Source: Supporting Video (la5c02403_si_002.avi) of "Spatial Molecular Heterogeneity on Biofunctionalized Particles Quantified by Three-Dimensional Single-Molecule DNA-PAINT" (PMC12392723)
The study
The authors develop a way to count and map DNA molecules attached to 1 µm magnetic polymer particles, using streptavidin–biotin or PLL-g-PEG click coupling. There are no cells; particles sit on a PLL-g-PEG-coated glass coverslip.

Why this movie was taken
It is a representative sample of the raw recordings. Particles carry single-stranded DNA docking strands; ATTO647N-labelled imager strands (500 pM in the experiments) in solution can bind them transiently. White signal in this single greyscale panel is fluorescence, presumably ATTO647N under the 640 nm laser. Illumination is an inclined sheet (HILO), and a cylindrical lens distorts each emitter's spot in x or y according to its height. Recordings used 100 ms exposures for 30 min; the printed clock here runs 00:00 to 01:00, apparently min:s, about 0.1 s per frame. Scale bar 5 µm. The text does not say which coupling method or DNA dose is shown.

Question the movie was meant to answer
What do the fluorescent signals look like over time, where do they occur, and can individual ones be told apart?

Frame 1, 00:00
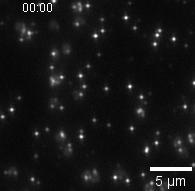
This is a molecular system without cells: single-stranded DNA docking strands on 1 µm polymer particles, and short complementary imager strands carrying ATTO647N in the surrounding solution. In DNA-PAINT generally, an imager diffuses too fast to form a spot, but once base-paired it is held in place and shines until the short duplex melts or its dye bleaches. Other imagers replace it, so repeated binding should reveal docking strands a few at a time, and binding frequency can be used to count them. The recording probes where these encounters occur and whether they can be told apart.

At the start, many imagers are already held in place, as the compact spots on a dark background show. Some groups, about 1–2 µm across, combine compact spots with a diffuse haze, which fits several imagers bound at different heights on one particle or on touching particles; the lens and defocus broaden those away from focus. Crowded groups partly merge, whereas isolated spots separate easily. The isolated ones could be imagers on sparsely occupied particles or strands stuck to the glass; the unlabelled particle outlines leave this open. A single frame cannot yet show whether any binding is transient.

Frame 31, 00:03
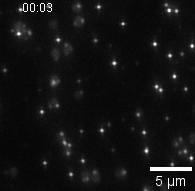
Imager strands are now visibly coming and going, which supplies the evidence of transient binding missing at the start. Within 3 s most isolated spots vanish and others light up elsewhere, holding still while lit, many for about 0.5–2 s. Imagers probably dissociate or bleach, and fresh ones arrive from solution; loss alone cannot separate melting from bleaching. Two isolated spots are lit at every sampled moment, so some imagers may stay longer or be stuck nonspecifically.

The hazy groups instead remain in place while their internal spots rearrange, as expected for immobilised particles carrying many docking strands, any few of which are occupied. At 500 pM, a single docking strand would typically wait minutes or longer for its next imager, so failure of isolated sites to relight does not exclude real docking strands on sparse particles or glass.

Isolated binding stays resolvable: a second imager lands about 0.6 µm from one already bound, and both remain distinct. Crowded particles still blend.

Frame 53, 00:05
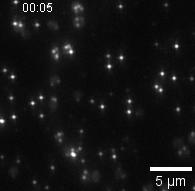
Imager exchange continues, and away from the particles arrivals outpace losses: about 29 isolated imagers are bound at 00:03 and 37 at 00:05, although most individual ones have changed. A swing of that size can be chance while solution imagers keep refreshing the bound pool. Neighbouring particles change independently: one adjacent pair goes from haze to two or three sharp spots each, while a particle about 3 µm away dims. This argues against an illumination or focus change and fits chance shifts in how many docking strands are occupied, and at what height.

Individual visits differ in length. Two imagers, each landing about 0.6 µm from one already bound, disappear within about 0.7 s, whereas the resolved close pair persists at every sampled moment. Two dimmer isolated spots also persist, so long binding or nonspecific sticking remains possible.

Most new isolated spots light fresh places. Since one docking strand is rarely revisited at 500 pM, this implies a large pool of binding sites away from the hazy groups, perhaps docking strands on the glass or transient nonspecific sticking.

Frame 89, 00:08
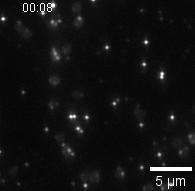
Imager strands that had stayed bound longest now leave independently, which weakens the idea that they were permanently stuck. In the persistent close pair, one imager is gone within about 0.6 s, while its partner remains for about 2 s more. A brighter neighbour outlasts both and is still lit. Such staggered losses fit random duplex melting or bleaching of separate molecules. One dimmer isolated spot stays lit at every sampled moment, so sticking remains possible there.

New imagers land about 0.4 and 0.5 µm from these two long-lived ones, and both pairs remain distinct. Fewer isolated imagers are bound by about 00:07 than at 00:06, which could be a chance dip in arrivals.

The particles as a group are now about a third dimmer than in the first 3 s, and most of them share the fall. Isolated imagers keep their brightness and spot width, so a loss of focus or light is unlikely. Bleaching of imagers already bound at the start, or of the particles' own glow, could explain it, as could fewer occupied strands. Rebinding continues all the same: in the adjacent pair, sharp spots give way to haze within 0.6 s, and one partner shows sharp spots again by 00:08. The hazy groups hold position, so the particles appear firmly immobilised.

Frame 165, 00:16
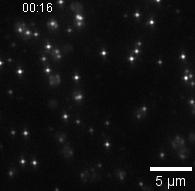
Imager strands have now replaced nearly the whole bound population away from the particles within 8 s, while total occupancy stays broadly similar. The resolved close pair is still lit at 00:10 and gone by 00:11. Fewer isolated imagers are bound at 00:15, but many new ones are lit by 00:16, so the dip was probably a chance fluctuation rather than bleaching of the docking sites.

One imager that landed beside that pair by 00:10 is lit at every sampled moment since, dimmer from 00:14. It could be one long visit, nonspecific sticking or successive binding at one spot.

The particles keep their places as their bound imagers change. One solitary hazy disc becomes, by 00:14–00:16, a patchy ring about 1.3 µm across, suggesting several imagers around the surface of a single 1 µm particle, though defocus can also produce rings. Another alternates between faint haze and sharp spots, which supports repeated binding to many docking strands.

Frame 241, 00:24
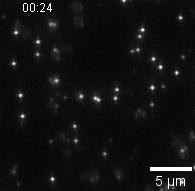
Imagers keep exchanging at a broadly steady rate, so occupancy holds while the bound molecules themselves change. Three resolved imagers, spaced about 1 µm apart, are all still bound at 00:17 and leave one after another within about 0.8 s: one end goes dark in a single step, the dimmer far end fades next, and the middle imager goes last, at about 00:18. Staggered losses suggest separate molecules melting off or bleaching independently. Several later visits span 00:20 to 00:22. One continues to 00:24, dimmer by then, again leaving a long stay and rebinding indistinguishable.

The particles retain working docking strands even when few imagers are bound. One isolated particle fades to faint haze by 00:21, then carries several spots in a patchy ring at 00:24. Another, almost dark at 00:16, shows spots by 00:17 and again at 00:24. This recovery favours low momentary occupancy over complete strand loss or damage.

Away from the particles, new imagers mostly land at fresh sites. One dim spot reappears where an imager was bound at 00:16, possibly revisiting the same docking strand, but a single coincidence is weak evidence. Imagers about 0.5 µm apart still resolve.

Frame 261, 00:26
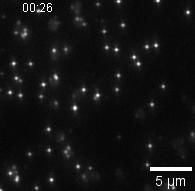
Imagers continue to exchange, and more isolated ones are bound at 00:26 than at 00:24. Because occupancy dips in between and then recovers, chance arrivals explain this better than a gain of docking strands.

Neighbouring visits again end independently. Of one pair about 1 µm apart, one imager is gone within 0.4 s, while its partner stays lit throughout. Elsewhere, an imager bound by about 00:25 gains a neighbour roughly 0.4 µm away, which leaves within 0.5 s as another binds about 1 µm away. These are separate sites, still resolvable. One dim spot brightens in place before vanishing, perhaps from a second imager too close to resolve, or a fresh imager replacing the first.

The particles fluctuate in opposite directions: one goes from two sharp spots to haze, while another, faintly hazy until just before 00:26, shows a cluster of several spots. Such opposite changes fit random occupancy of many docking strands on each particle, rather than a shared change in illumination or focus.

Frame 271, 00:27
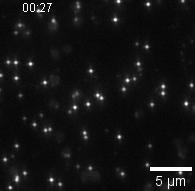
Imager exchange is fast enough here that many isolated sites change occupant within about a second, with both losses and arrivals. Two imagers about 1.2 µm apart vanish together within roughly one 0.1 s exposure, while a nearby pair loses only one partner, so chance timing remains a sufficient explanation. Three imagers then bind in a small cluster at previously dark sites.

One imager, very dim at 00:26, reaches full brightness almost at once and stays bound, probably because it arrived partway through an exposure. That could also explain the earlier spot that brightened in place. Another drops to a steadier dimmer level, more like loss of one of two unresolved imagers, or replacement.

A particle loses its brightest bound imagers within about 0.1 s, leaving a faint ringed haze, while another gains a sharp spot at its edge. Separate visits about 0.5–0.6 µm apart still resolve.

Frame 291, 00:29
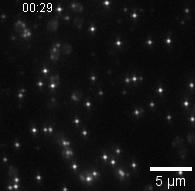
Two sites away from the particles go dark and light again within about a second, although most new imagers still bind fresh places. A pair about 0.6 µm apart looks unchanged over this interval, yet one imager and then the other vanished and both sites were dark around 00:28. The site lost last relit after only about 0.2–0.4 s, the other after about 1 s and so far only briefly, each within roughly 0.1 µm of its original position. At 500 pM a single docking strand should rarely refill so soon: with an association rate measured for another docking–imager pair, about 1.3 million per molar per second [PMC9887648], its mean wait would be around 25 minutes. Dye blinking while the imager stays bound is therefore probable, especially for the shorter gap; several strands clustered at each site remain possible. Unchanged endpoints therefore do not prove one continuous visit.

Other imagers do stay lit at every sampled moment for 2 s, which could be long binding or sticking.

Several particles gain bound imagers: the broad haze low in the field develops resolved spots, and another faint disc becomes a spotted ring while its immediate neighbour stays hazy. Others lose sharp spots, again favouring independent occupancy. One new elongated spot is probably two unresolved imagers, though lens distortion could contribute.

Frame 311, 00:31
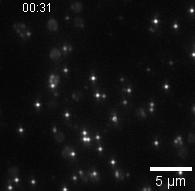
Imagers now gather step by step at one place. One stays lit throughout; a second lands about 0.8 µm away and, within roughly 0.4 s, a third about 0.5 µm from the second. All three remain resolved. They may occupy separate docking strands on the glass or a sparsely coated particle, though nonspecific sticking is possible.

The resolution limit shows where one imager becomes brighter and elongated for about 1 s, then returns to a single, dimmer spot. A second imager probably bound and left too close to separate, which strengthens the earlier two-imager reading of elongated spots. Elsewhere, the pair about 0.6 µm apart loses one partner within 0.4 s and the other roughly 1 s later.

The particles keep fluctuating independently. One shows a single sharp spot, then a cluster of several, then faint haze; another gains three sharp spots while an adjacent haze stays dim. Brief shifts in occupancy and in imager height explain this better than loss of docking strands.

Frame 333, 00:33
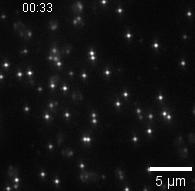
The resolved trio loses the imager that had been there longest, at about 00:32, while the other two, about 0.5 µm apart, stay lit at every sampled moment. The one that leaves was the earliest to bind, yet order of arrival need not set order of departure when duplex melting or bleaching is random. Elsewhere, one imager stays while its neighbour on one side is replaced by another on a different side within about 0.4 s, suggesting separate binding sites clustered together, perhaps docking strands on glass or on a sparse particle.

In another close pair, one imager disappears and a new one binds roughly 0.25 µm from the vacated position. Simultaneous spots that close would largely merge, so staggered binding probably reveals two sites that steady light would blur together.

On one particle, an imager at the edge remains visible while the surrounding spotted ring fades to haze, consistent with independent visits on a shared surface, though sticking could explain the survivor. A nearly dark particle regains spots within about 0.4 s, and a hazy one develops a cluster while another loses its spots, again favouring fluctuating occupancy over strand loss.

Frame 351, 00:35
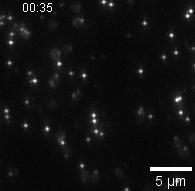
Imagers now exchange within one tight group of sites. Of a pair about 0.45 µm apart, one imager stays lit while a third binds roughly 0.35 µm from its partner. The partner then leaves, the third follows within about 0.6 s, and the survivor dims. This staggering reveals three sites that would largely blur together under steady light, perhaps docking strands clustered on glass or on a sparse particle.

Elsewhere, one dim spot jumps to full brightness within about 0.3 s, holds for 0.6 s or more, then returns to its former dim level in place. A second, unresolved imager probably came and went beside a lasting dim one, though dye-brightness fluctuation is possible.

Another pair, about 0.7 µm apart, stays lit at every sampled moment, as does the imager at one particle's edge while that particle's spots fade to haze. Long visits, rapid rebinding and sticking remain indistinguishable there. Other particles brighten as neighbours fade, so occupancy still fluctuates independently.

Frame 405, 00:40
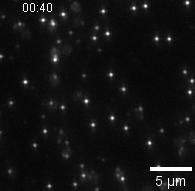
Imagers replace most of the bound population within 5 s, but a few sites away from the particle haze now look distinctly long-lived. One bright spot drops to a dim level by 00:36, then holds that level at every sampled moment through 00:40. A second imager probably left or bleached beside a lasting dim emitter, perhaps a stuck one; a dye dimmed by its surroundings is also possible. Another site also dims in one step but never goes dark. A third, beside a particle, changes level several times and goes dark for about 0.2–0.4 s near 00:38 before relighting in place. A gap that short fits dye blinking better than a fresh imager, so that apparent stay is not one steady signal. By contrast, a group of four imagers spanning about 2 µm disappears within 1 s.

Another imager persists for about 4 s while a neighbour roughly 0.5 µm away comes and goes, so their visits end independently.

Particles keep cycling: one shows three sharp spots at 00:38, fades to haze within a second, then regains a spot. A faint particle low in the field gains a cluster while one near the opposite edge fades, again favouring chance occupancy over strand loss.

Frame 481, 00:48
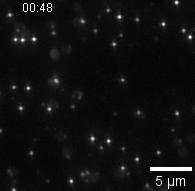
Imagers again replace most of the population bound away from the particles, and occupancy dips on the way: from about 30 isolated imagers near 00:40 it falls to little over 20 at 00:44–00:46, then is back to nearly 30 at 00:48. The recovery points to chance arrivals rather than loss of binding sites. New long stays have begun. One isolated spot, dark at 00:40, is lit at every sampled moment from 00:41 to 00:48. Another, beside the hazy group nearby, persists from 00:42. They may be long duplexes, rapid rebinding or sticking.

A pair about 1.5 µm apart dims together at 00:41. One imager has vanished by 00:42, while its partner is bright again, then gone by 00:44. Blinking, exchange or partial-exposure timing could explain the recovery, so a dim level alone need not mean that a second imager has left.

Particles still fluctuate independently. Three on the same side of the field carry unusually bright signal from about 00:40 to 00:46 and then fade, while one is nearly dark at 00:42 and carries changing bright spots from 00:44 onward. A third pattern is recovery from near darkness to a patchy ring, supporting repeated binding to many retained docking strands.

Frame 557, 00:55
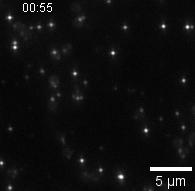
Imagers bind in a brief surge and then thin out. More isolated ones are bound at 00:50 than at 00:48, but fewer by 00:51 and at 00:55. The swings go both ways, so chance still explains them better than lost docking strands, though this interval cannot rule out slow depletion.

One imager, round and single at 00:48, becomes a brighter, elongated spot at 00:49–00:50, is single again at its original position by 00:51, and is gone by 00:53. A second imager probably bound and left roughly 0.3 µm away, supporting the earlier reading over lens distortion. Elsewhere, two imagers about 1.2 µm apart leave separately, and a lasting one gains a resolved neighbour about 0.5 µm away. One isolated spot stays lit at every sampled moment but dims by 00:50, so a long visit, rebinding or sticking remains possible.

Particles still vary independently: one smooth disc gains sharp spots and another shows three, while a spotted group fades to haze.

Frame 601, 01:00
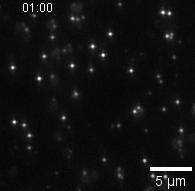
Imager arrivals recover within about 2 s. About a third more isolated imagers are bound from 00:57 to 01:00 than at 00:55, which weakens the slow depletion left open there and again favours chance fluctuation, at least away from the particles.

Several visits begin and end in view. One bright imager binds by 00:56, holds through 00:58 and is gone by 00:59. Of an upright pair about 0.6 µm apart, one leaves within 0.7 s and its partner lasts about 2 s or more. At 00:57 a loose line of imagers spans several micrometres, but most vanish within 0.7 s and only some stay, so chance alignment explains it without a shared anchor.

A new pair, about 0.7 µm apart, dims together at 01:00 while separate imagers nearby stay bright. This is probably not an illumination change; near-simultaneous release or blinking is possible.

The particles do not recover as a group: over 00:50–01:00 they average about a fifth less light than at 00:10–00:30, while lone imagers are as bright as before. Fading particle glow, lower occupancy or some loss of docking strands could each contribute. One faint particle still regains two sharp spots on a ringed haze by 01:00, so docking strands remain usable after a minute. Most isolated imagers stay resolvable, though crowded ones still blend.

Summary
Docking strands, presumably on immobilised 1 µm particles, capture ATTO647N imager strands from solution. In DNA-PAINT generally, an imager shines while base-paired and held still, then melts off or bleaches, and another replaces it.

At 00:00 many imagers were already bound. By 00:03 most isolated ones had been exchanged, with many visits lasting about 0.5–2 s. The population away from the particles was almost wholly replaced between 00:08 and 00:16. It stayed near 30 bound imagers throughout, rising to about 40 near 00:28 and falling to little over 20 at 00:44–00:46. Because the dips recovered, chance fits better than lost binding sites there.

About twenty hazy discs, probably particles, kept their places while their bound imagers rearranged. Neighbours brightened and faded independently, and nearly dark particles regained spots, as at 00:24 and 00:44, which fits many reusable docking strands. As a group, however, the particles dimmed: by about a third from the first 3 s to 00:06–00:09, and to about half their starting level in the last 10 s, while lone imagers kept their brightness and sharpness. At 01:00 imagers were still binding particles and the surface between them.

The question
The movie answers this partly. Over time, imagers appear as compact spots that switch on, hold still and vanish; comparing 00:00, 00:16, 00:29 and 01:00 shows the turnover. They occur in fixed discs about 1.2–1.3 µm across, sometimes as patchy rings (00:16, 00:24), where visits begin several times more often per area than elsewhere, and also at many isolated places. Without particle outlines, calling the discs particles is a strong inference rather than a direct observation.

Isolated imagers can be told apart, including pairs about 0.4–0.6 µm apart (00:03, 00:29). Crowded ones blend (00:00, 00:29), although staggered visits exposed sites 0.25–0.35 µm apart (00:33, 00:35). Raw frames give neither heights nor docking-strand counts.

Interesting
1. Imagers bind widely away from the discs, mostly at fresh sites. Their spots are nearly uniform in shape, unlike the broader, more varied ones on the discs. With this lens that suggests one height, probably the glass, rather than unseen sparse particles. DNA on the glass or nonspecific sticking remain possible. If every visit were specific and the association rate matched that of another docking–imager pair (about 1.3 million per molar per second [PMC9887648]), the glass would need roughly 75 strands per µm². Docking-free particles, bare coated glass and a mismatched imager would separate these.

2. Two sites about 0.6 µm apart went dark and relit within about a second (00:27–00:29), one after only 0.2–0.4 s. Across the movie, about 5% of visits away from the discs relight in place within a second, far above chance, whereas one strand at 500 pM should wait many minutes. In another DNA-PAINT sample, dye blinking during binding produced dark gaps of up to about 0.6 s [PMC12982735]. I am fairly confident that blinking contributes; clustered strands and sticking could too. Varying imager concentration and laser power would help: rebinding should scale with concentration, and photophysics with power.

3. The particles' fading is shared by most of them and is not a focus or illumination effect. Bleaching of their own glow or of imagers bound before recording could dominate early. Light-driven loss of docking strands is known from DNA-origami samples [PMC6321339] and would bias counts; my confidence in any one cause is low. Imaging the same particles without imager, then with it at several laser powers, would test this.

